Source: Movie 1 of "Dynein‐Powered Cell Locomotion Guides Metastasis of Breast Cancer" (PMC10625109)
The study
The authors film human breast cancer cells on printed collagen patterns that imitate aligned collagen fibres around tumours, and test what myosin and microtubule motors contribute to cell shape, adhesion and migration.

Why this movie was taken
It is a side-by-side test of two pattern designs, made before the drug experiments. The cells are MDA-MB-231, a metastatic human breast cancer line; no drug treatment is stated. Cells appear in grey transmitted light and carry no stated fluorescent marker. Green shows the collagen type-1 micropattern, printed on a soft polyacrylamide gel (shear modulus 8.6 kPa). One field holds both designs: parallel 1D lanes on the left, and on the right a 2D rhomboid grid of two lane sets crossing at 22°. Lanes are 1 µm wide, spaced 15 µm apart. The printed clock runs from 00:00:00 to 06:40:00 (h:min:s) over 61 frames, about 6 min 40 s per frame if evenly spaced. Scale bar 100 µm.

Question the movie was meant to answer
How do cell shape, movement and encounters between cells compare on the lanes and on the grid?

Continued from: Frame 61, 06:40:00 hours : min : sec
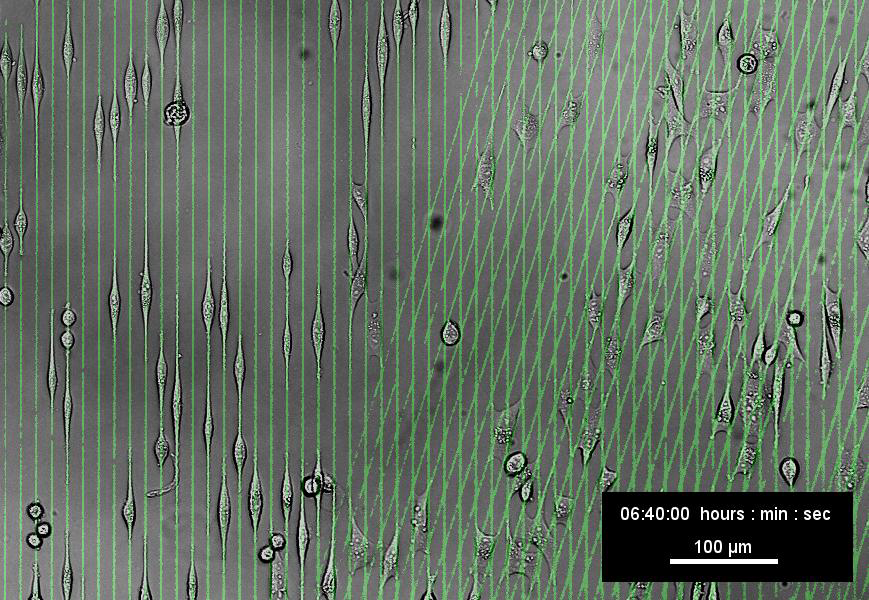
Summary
MDA-MB-231 cells presumably hold collagen through integrins and move by extending the front while myosin II pulls the body and frees the rear. At 00:00:00 many cells on both designs are spindles. By 02:46:40 the designs differ more: lane cells stay slim with long end processes, while many grid cells flatten across several lines. By 04:40:00 some grid cells are blunt squares with concave edges, as seen on other biaxial collagen lines, where contractile tension pulls between adhesions (PMC6244288). These shapes are reversible; a square cell narrows by 05:33 and a star-shaped one compacts by 06:06.

Lane cells crawl along their line, often in stops and starts, and several reverse. Grid cells also change track, as one does by 06:26. Division interrupts migration: lane cells cleave by 00:06, at 00:20, 03:33, 04:40 and later, and grid cells by 04:13, 04:26 and 06:13. Rounded cells loosen their grip, and daughters often swivel before re-adhering. Some lane daughters are still round at 06:40:00.

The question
The movie answers partly. Shape is the clearest difference: lanes keep cells spindle-shaped, while the grid gives mixed, often broad forms (02:46:40, 04:40:00, 06:40:00). Movement differs in direction more than in speed. Lane cells keep to one axis; the furthest covers over 200 µm in about 6 h, and another reverses near 03:46 and then covers about 150 µm at 0.9 µm/min, while many barely advance. Grid cells reach 1.3 µm/min over an hour and can turn onto another line. Typical speeds over 40 minutes are similar, about 0.25 µm/min in 30 lane tracks and 0.3 µm/min in 37 grid tracks, but many tracks are incomplete. For encounters, one lane pair stalled tip-to-tip by 02:06 and one cell then backed away, whereas grid cells drew side by side around 02:46–03:20. That supports bypass on the grid, but from few examples and one field.

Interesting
1. A 1 µm line may guide division weakly. Lane cells cleaved obliquely (00:06), across (00:20), along (03:33) and across (04:40) their lines, and sisters swivelled later, whereas HeLa spindles on line patterns align with the line (PMC4910015). Too little residual adhesion could explain this, or contact with neighbours. Moderately sure of the variation, unsure of the cause. Test: label chromosomes, spindle and integrins, and score axes on lines of different widths.

2. Daughters differ in how they re-adhere. The 00:06 pair spread on adjacent lanes by 00:46 and the 03:33 pair on one lane by 04:07. In the 00:20 pair, one daughter stayed round for two hours and was lost as a separate cell at 02:33, where its sister's body grew stouter. Poor access to collagen, or fusion after failed abscission, could explain that. Fairly sure of the variation, unsure of fusion. Test: label nuclei, membrane and paxillin, and vary collagen density.

3. A spindle appears to carry a detached cell. A blebbing lane cell rounded by 02:00 and later moved about 100 µm in step with a neighbouring spindle (04:26–06:40). Cell–cell adhesion or a membrane tether could couple them. Sure of the shared motion, unsure of the link. Test: membrane labels, and laser cutting between the two cells. The crooked strand seen from 02:33 is more likely a loose fibre: similar ones drift past, and the cell that dragged it left it behind by 05:20.

